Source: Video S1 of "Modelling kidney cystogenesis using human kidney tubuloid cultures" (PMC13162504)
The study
The authors grow tubuloids (organoids of adult human kidney tubule epithelium, from non-tumour nephrectomy tissue) in collagen domes or in suspension without a matrix, compare the two, and test how each responds to raised cAMP signalling.

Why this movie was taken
To follow passage 2 suspension tubuloids live. Dissociated cells were loaded with Calcein-AM (green, live-cell dye) before seeding at 5000 cells per well in ultra-low attachment plates. Phase contrast (grey) and green fluorescence are overlaid. Three panels, left to right: untreated (medium only), DMSO (vehicle) and 10 µM Forskolin, which activates adenylyl cyclase. Treatment began after four days of culture, so the Forskolin panel is not yet treated at the start; a "+ treatment" label appears below the panels. Images were taken every 3 h with a 4x objective; the printed clock runs from 0 to 6 d 21 h. Scale bars 500 µm.

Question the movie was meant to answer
How does the form of suspension tubuloids change over days in culture, and does it differ between the three conditions once treatment starts?

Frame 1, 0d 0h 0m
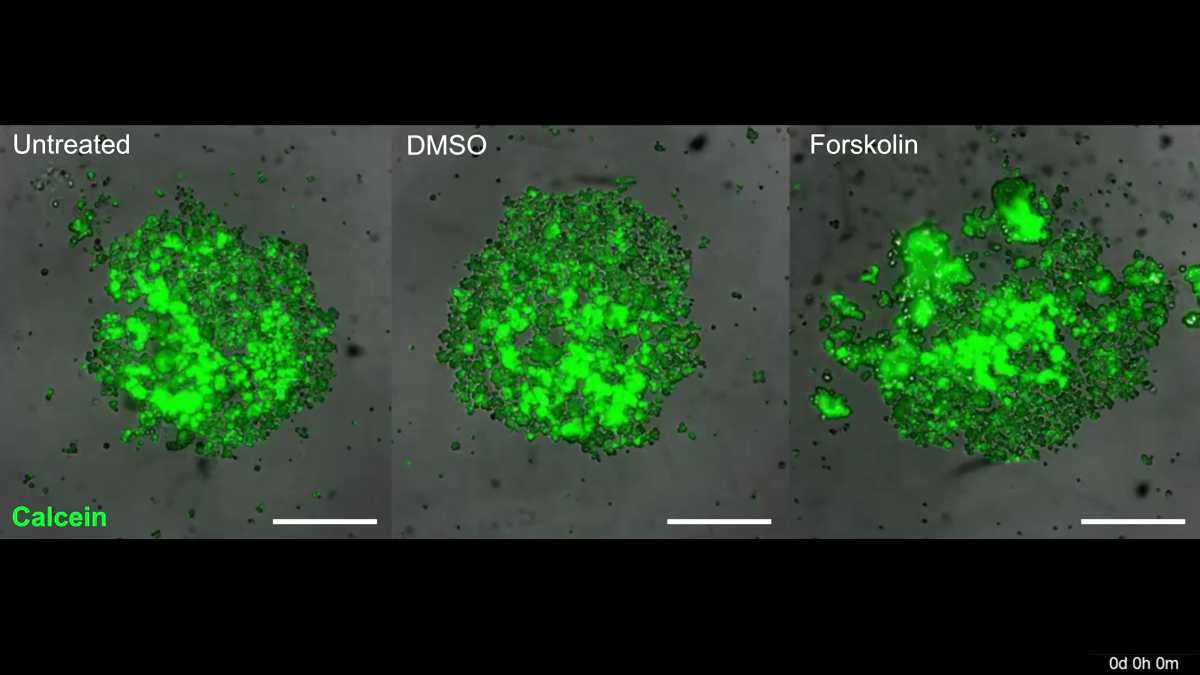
Tubule epithelial cells from adult human kidney have been dissociated and must now rebuild a tissue without any matrix. With nothing to attach to, they can only hold on to each other. In other epithelia, cadherin contacts draw such cells together, then tight junctions and apical–basal polarity allow a sealed lumen to form. The experiment will probe what raised cAMP does to that structure. Forskolin drives adenylyl cyclase, and in renal cyst models cAMP promotes chloride secretion through CFTR, with water following, as well as proliferation (PMC3594167). Swelling would need a closed epithelium secreting toward an enclosed lumen.

For now the cells are mostly gathered rather than organised: in the two control wells they form a loose, grainy sheet about 1.2–1.3 mm across, with individual round cells still distinct and ragged margins, probably collected by settling. Calcein retention shows that many cells have active esterases and intact membranes. The brightest patches are probably multicellular clumps or thicker piles, though uneven dye loading could contribute. The future Forskolin well already differs: its cells are scattered more widely, with large, smoother-edged bright clumps beside a less regular sheet. Some may be incompletely dissociated tubuloid fragments. No drug is present yet, so this is starting variation, to be remembered when the wells are compared later.

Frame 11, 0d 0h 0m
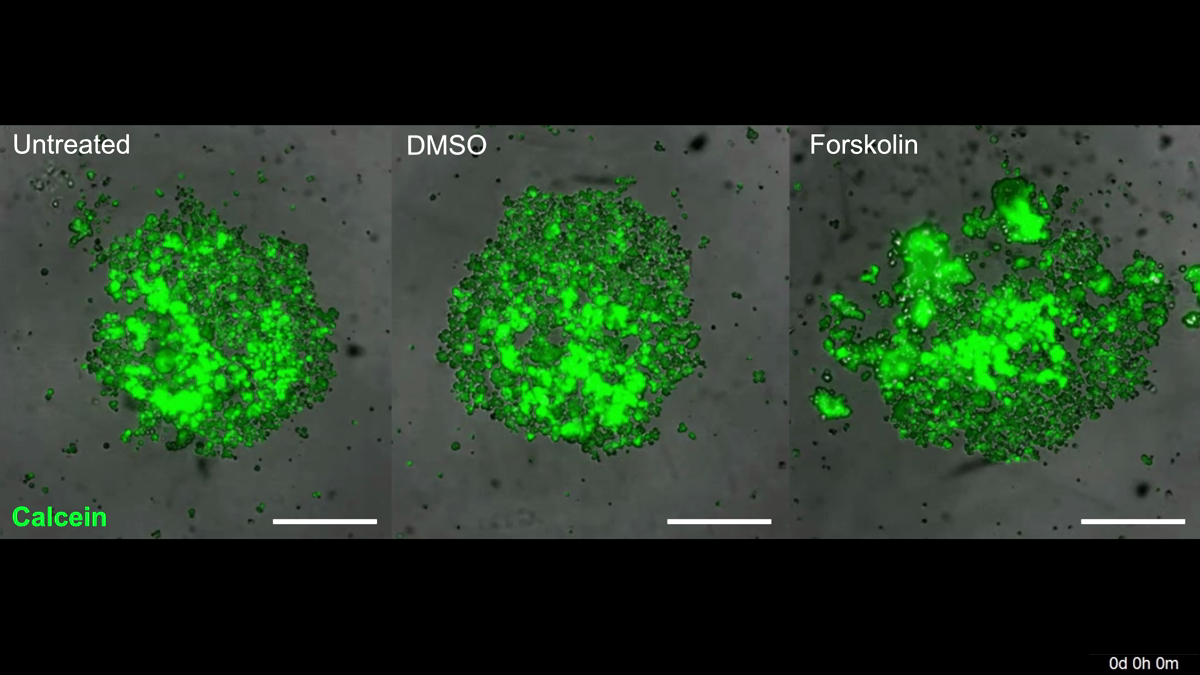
The cells have not changed: the clock still reads zero and every clump and single cell keeps its place, so no biological time has passed and this is the same starting state. It says nothing yet about how fast the cells adhere or compact.

The untreated well adds one detail to the baseline. Among the grainy single cells sits a smooth, round body roughly 100 µm across, several cell diameters wide, with fairly even calcein signal. It is too large to be one ordinary tubule cell, so it is probably a small tubuloid or cyst-like fragment that survived dissociation, though a tightly rounded clump is also possible and no lumen can be resolved. If so, incompletely dissociated tissue is not limited to the future Forskolin well, and any round, hollow-looking structure seen later need not have been built entirely from single cells.

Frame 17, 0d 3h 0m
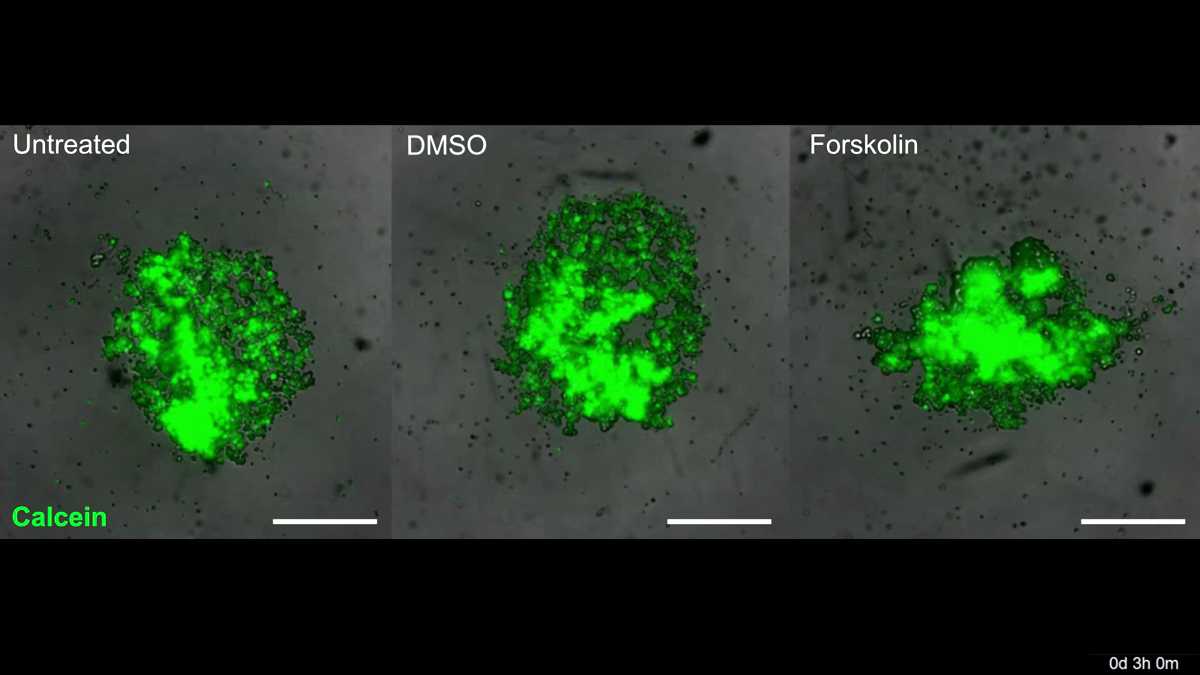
The cells have begun pulling together into a tissue. Within three hours all three sheets shrink and many bright patches that were separate become continuous masses, the DMSO sheet narrowing from roughly 1.25 to 1 mm. This is too fast for growth, and division would enlarge the sheet. New cadherin contacts and actomyosin tension are probably drawing neighbours inward, with settling or medium movement perhaps helping. The brighter calcein most likely reflects cells piling up, not better viability. Small dark particles stay scattered outside, probably debris or dead cells unable to adhere.

The future Forskolin well compacts most, still without drug. Its outlying clumps have been drawn in, and one with a dim cap and bright base kept its shape as it moved, supporting the idea that it was already cohesive. Pre-existing contacts may give this well a head start. The gaps in the sheets remain irregular spaces between clusters, with nothing yet showing a sealed lumen.

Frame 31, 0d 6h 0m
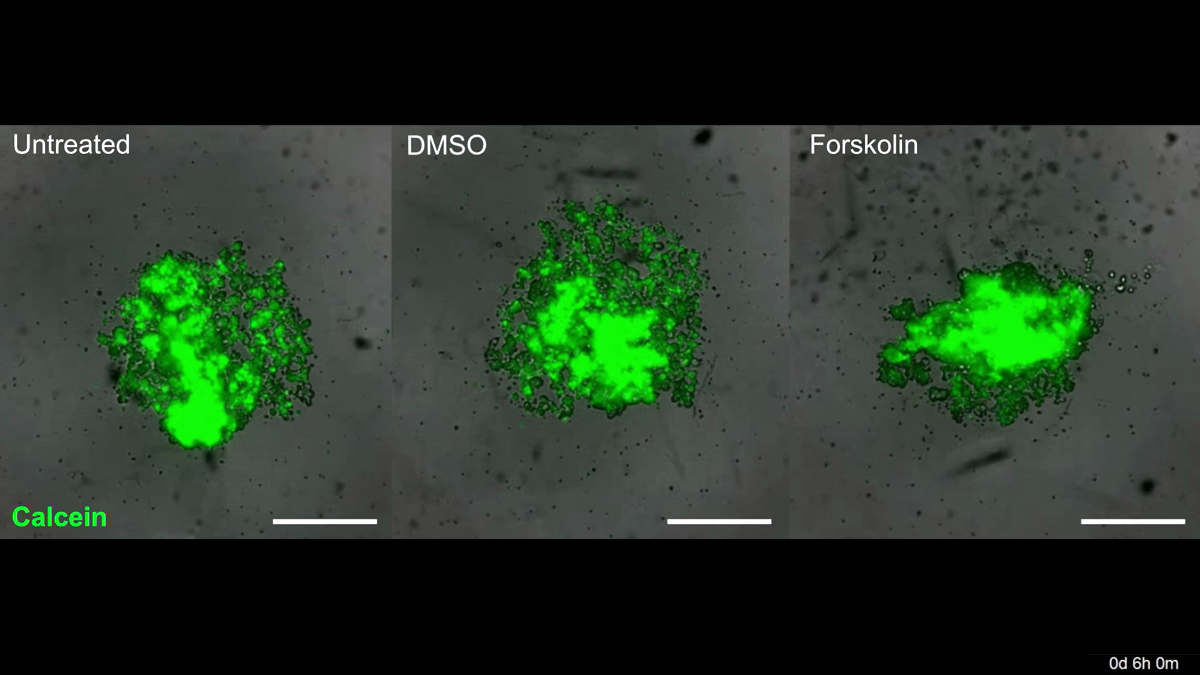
The cells are now contracting on two scales: bright masses fuse into cores, while the thinner sheet around them breaks into small clusters. In the untreated and DMSO wells the overall outline shrinks little, yet gaps between peripheral clusters widen and the DMSO patches gather into a more compact central mass. Neighbours are probably tightening on each other faster than the whole sheet can draw in, so weak links between clusters give way.

The still undrugged Forskolin well stays ahead, narrowing from about 1.3 to 1 mm. Its two upper lobes have merged with the main mass, closing the notch between them, and the dim cap persists as a bump on the fused edge. The clumps have therefore joined without obvious mixing, consistent with cohesive pieces adhering at their surfaces. A few rounded cells with little calcein remain outside, perhaps dying or poorly adhesive. The saturated cores would hide any small lumen.

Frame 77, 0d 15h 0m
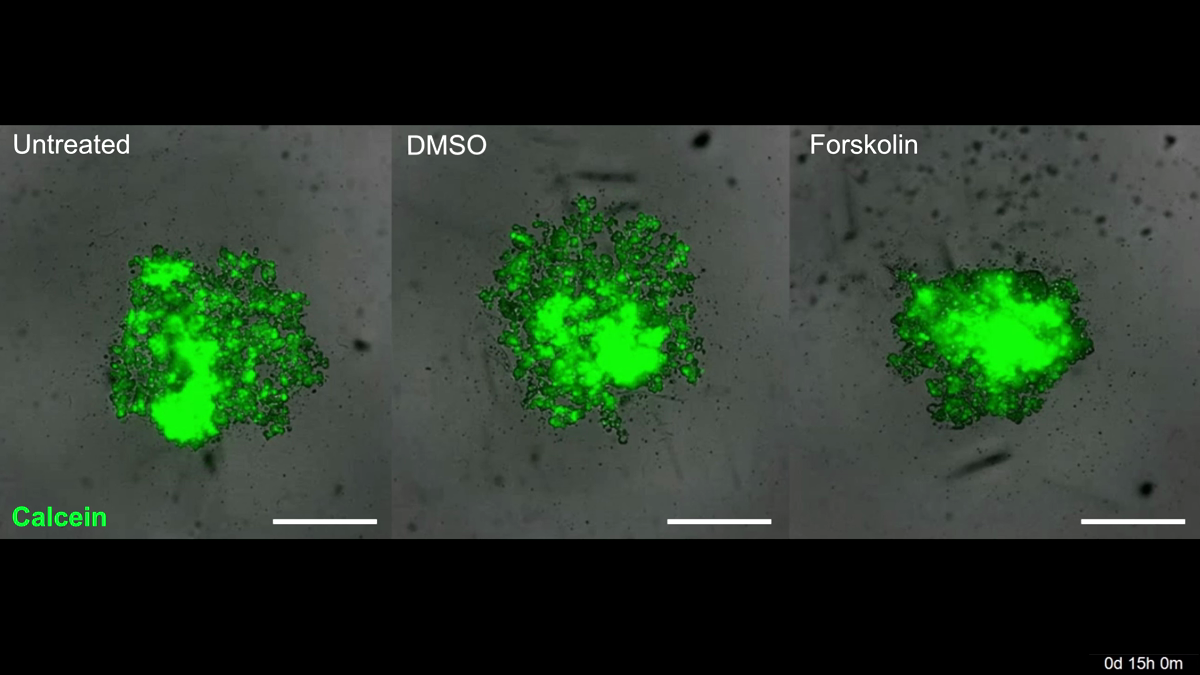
The aggregates have moved from rapid gathering to slow rearrangement. Over nine hours the untreated and DMSO outlines stay about 1 mm across, so inward contraction of the whole sheet has largely stalled. The cells are now pulling mainly on their neighbours: in the untreated well, the bright patches linking the upper clump to the main core thin out, leaving the clump more distinct. Probably each cluster tightens around its own centre while the rim holds together through few, weak contacts. With no matrix to pull against, there is little to guide these clusters into one body.

The still undrugged Forskolin well progresses furthest. Its ragged side arm is drawn in and its outline becomes rounder, as expected if cohesion and cortical tension reduce exposed surface. The stray rounded cells beside it are gone early on, either captured or drifted away. No enclosed lumen is visible in any well, and the bright cores could still conceal one.

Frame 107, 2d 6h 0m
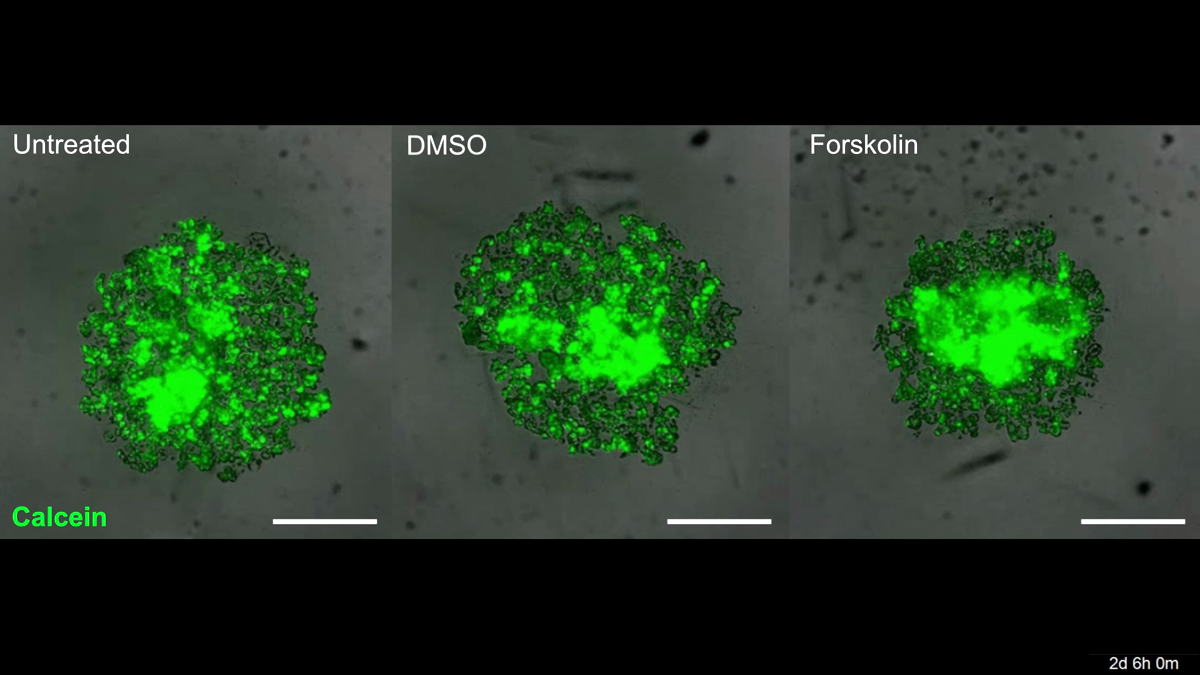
The aggregates have stopped contracting and started to enlarge, all before any drug. Little changes up to 18 h, so the expansion falls in the unimaged day and a half that follows: by 2 d 6 h the untreated body has grown from about 1.0 to 1.2 mm and the Forskolin-well body from roughly 1.0 × 0.8 to 1.1 × 1.0 mm, with DMSO widening most. The earlier compaction, including that well's rounding, was therefore not a steady march toward one sphere.

The cells probably gain area in two ways: division, plausible over this time, and piles spreading out. The untreated upper clump losing its solid brightness and its core shrinking fit spreading, but calcein loss through leakage, transporter efflux or dilution by division could also dim them, so dimming alone need not mean death. The rim becomes a crowd of small clusters with distinct boundaries, suggesting many local aggregates rather than one epithelium.

The first lumen candidates have also appeared. The undrugged Forskolin-well core now holds dim, rounded zones with bright margins, the clearest roughly 200 µm across, and a clear, thin-walled body about 100 µm wide sits on the untreated rim. These could be young cavities, but thinner or poorly dyed centres would look alike, and such small bodies cannot explain the growth of whole aggregates.

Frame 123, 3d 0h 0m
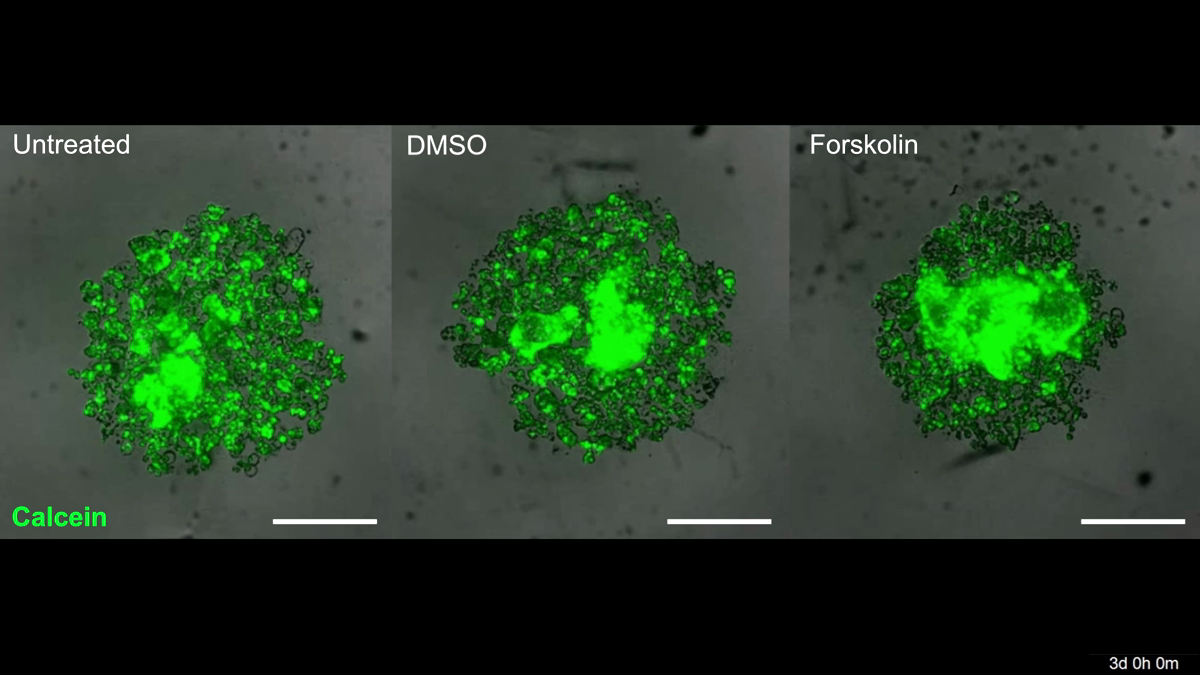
The signs that clusters are hollowing into epithelial structures spread further, still with no drug present. In the DMSO well, the ragged patch beside the core has separated into a compact, smooth-edged body about 300 µm long, with a dim centre inside a bright rim. The undrugged Forskolin-well core keeps its dim, rounded zones, and small clear-centred, thin-walled bodies now dot the untreated rim. Cells polarising around a lumen would look like this, but so would a shallow dip, a thinner or poorly dyed centre, or, for the smallest, swollen dying cells. A closed cavity is not proven.

The notch in the DMSO outline has filled while its overall size barely changes, so neighbours have mainly rearranged. The Forskolin-well body grows more, from about 1.1 × 1.0 to 1.2 × 1.2 mm, largely through its dim rim, where spreading or division fits better than swelling. Fluid-driven swelling of individual clusters stays possible, so any later cysts must be judged against this pre-drug hollowing.

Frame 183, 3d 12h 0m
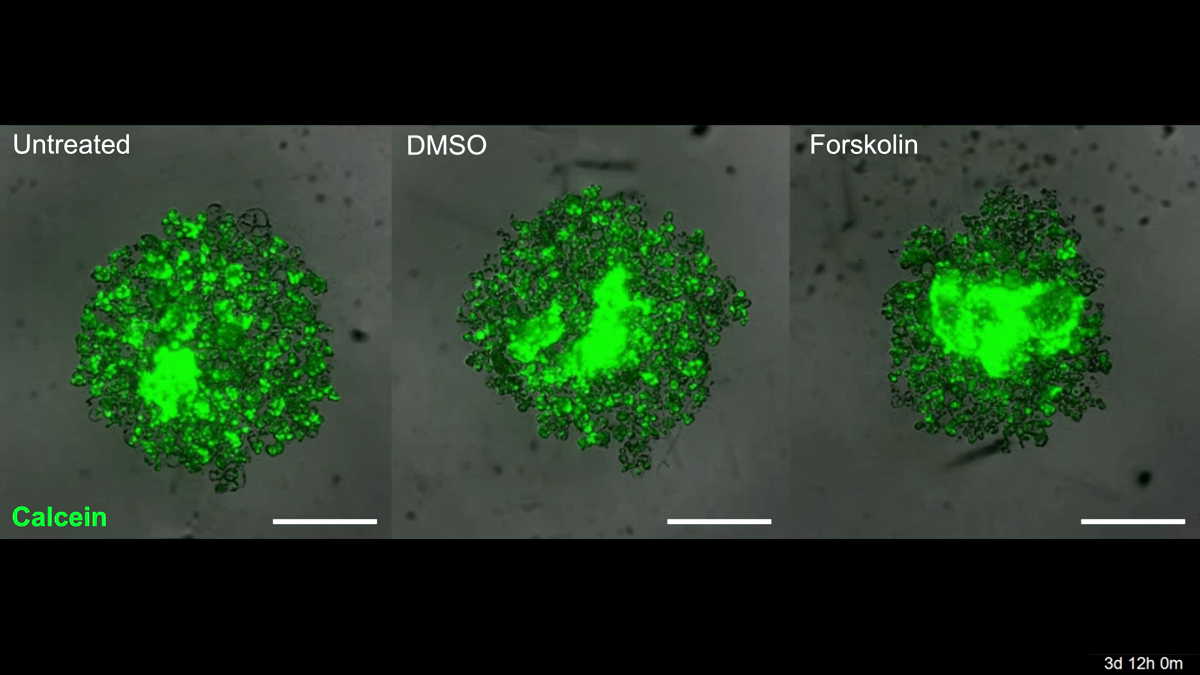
The aggregates are remodelling more than growing, still without drug. In the untreated well, rim clusters close the side notch by about 6 h and the outline rounds up at a nearly constant 1.3 mm width; the DMSO rim also loses many open gaps. Neighbouring clusters are probably adhering and sliding together, perhaps helped by division. The Forskolin-well body instead narrows from about 1.2 to 1.1 mm at nearly constant area, with indentations beside its upper lobe, while its core tightens slightly, so steady expansion has paused there.

The DMSO satellite weakens my earlier lumen reading: its dim centre fills within about 6 h and the body becomes ragged, while the main core extends toward it. A shallow dip or temporary arrangement of cells fits better, though a collapsed cavity is possible. The dim, bright-rimmed zone in the Forskolin-well core persists. At the untreated rim, a thin-walled, calcein-poor body changes from an elongated to a rounder form about 150 µm across, too large for one ordinary swollen cell, but fine internal lines cross it, so it may be several small vesicles pressed together. These remain better lumen candidates, but closure is unproven.

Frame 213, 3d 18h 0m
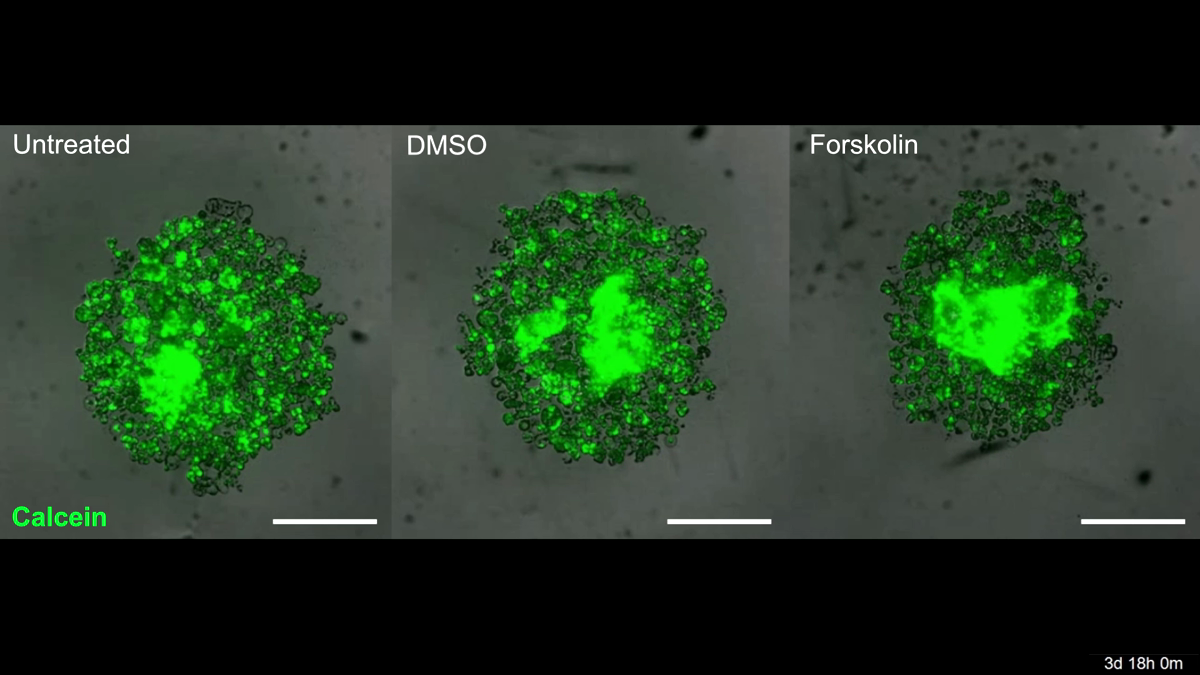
The aggregates are still rearranging rather than growing, and the DMSO well shows that their cohesive masses can part as well as join. Within about 3 h the arm its core had extended toward the satellite withdraws, opening a clear gap; by 6 h the core is broader, while the satellite stays separate. The earlier extension was therefore not the start of lasting fusion. Cells within each mass probably hold each other more strongly than they hold cells across the gap, though rotation or shifting in depth could contribute. The DMSO rim also draws in its lower tail, and the outline narrows from about 1.4 to 1.3 mm.

At the untreated rim, the large thin-walled body gives way to a cluster of smaller rounded bodies, weakening its case as a stable lumen; collapse, turning or dispersal are all possible. The undrugged Forskolin-well core keeps its right-hand dim zone but narrows slightly, while a notch opens in its upper rim. This reversible remodelling is part of the pre-drug baseline.

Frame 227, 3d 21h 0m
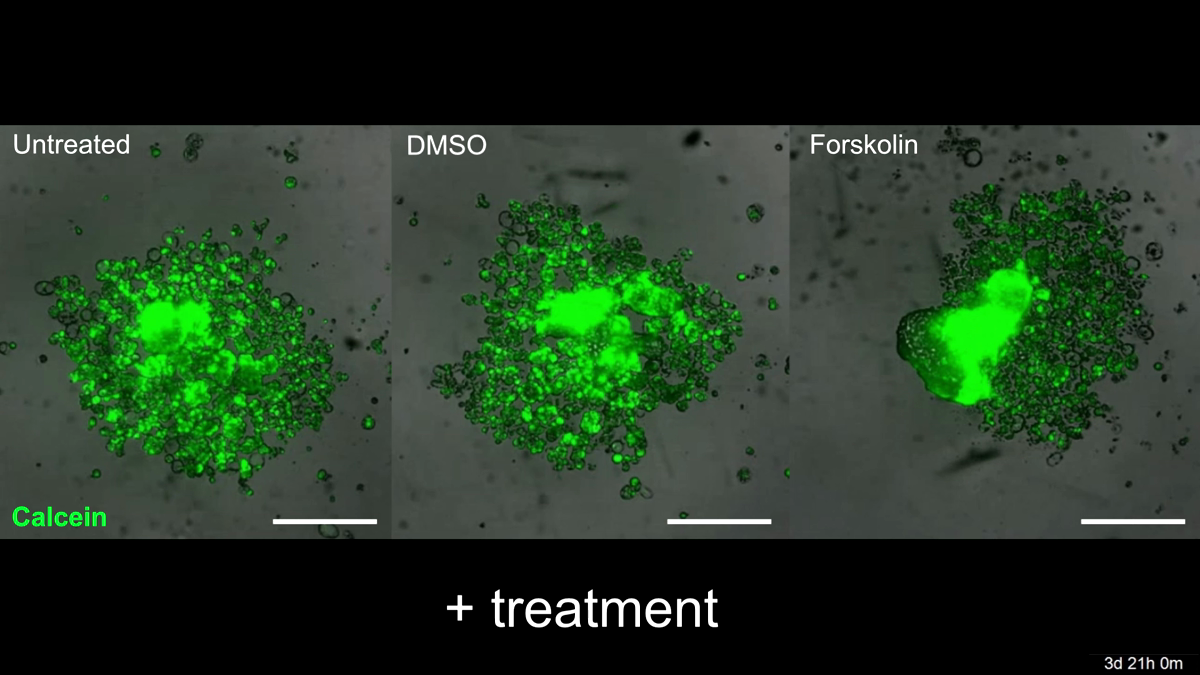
The three aggregates have been mechanically disrupted around treatment, and this is not yet a drug response. Within 3 h the untreated well, which gets medium only, is rearranged as much as the others: its core sits elsewhere, its outline becomes ragged, and stray clusters appear around all three bodies. Fluid added to the wells probably sheared and turned them. The way they yield supports weak contacts between rim clusters: the DMSO body spreads from about 1.3 to 1.5 mm and sheds small groups that themselves stay intact, many still retaining calcein.

The Forskolin-well core stays in one piece, about 700 µm long, but now lies at the aggregate's edge. It exposes a smooth-edged, calcein-poor lobe roughly 450 µm tall, resembling a continuous epithelial wall, perhaps around a lumen. cAMP-driven secretion can act within hours, but this lobe was more likely hidden beneath the core and revealed by turning. Later swelling should be judged from this new starting shape.

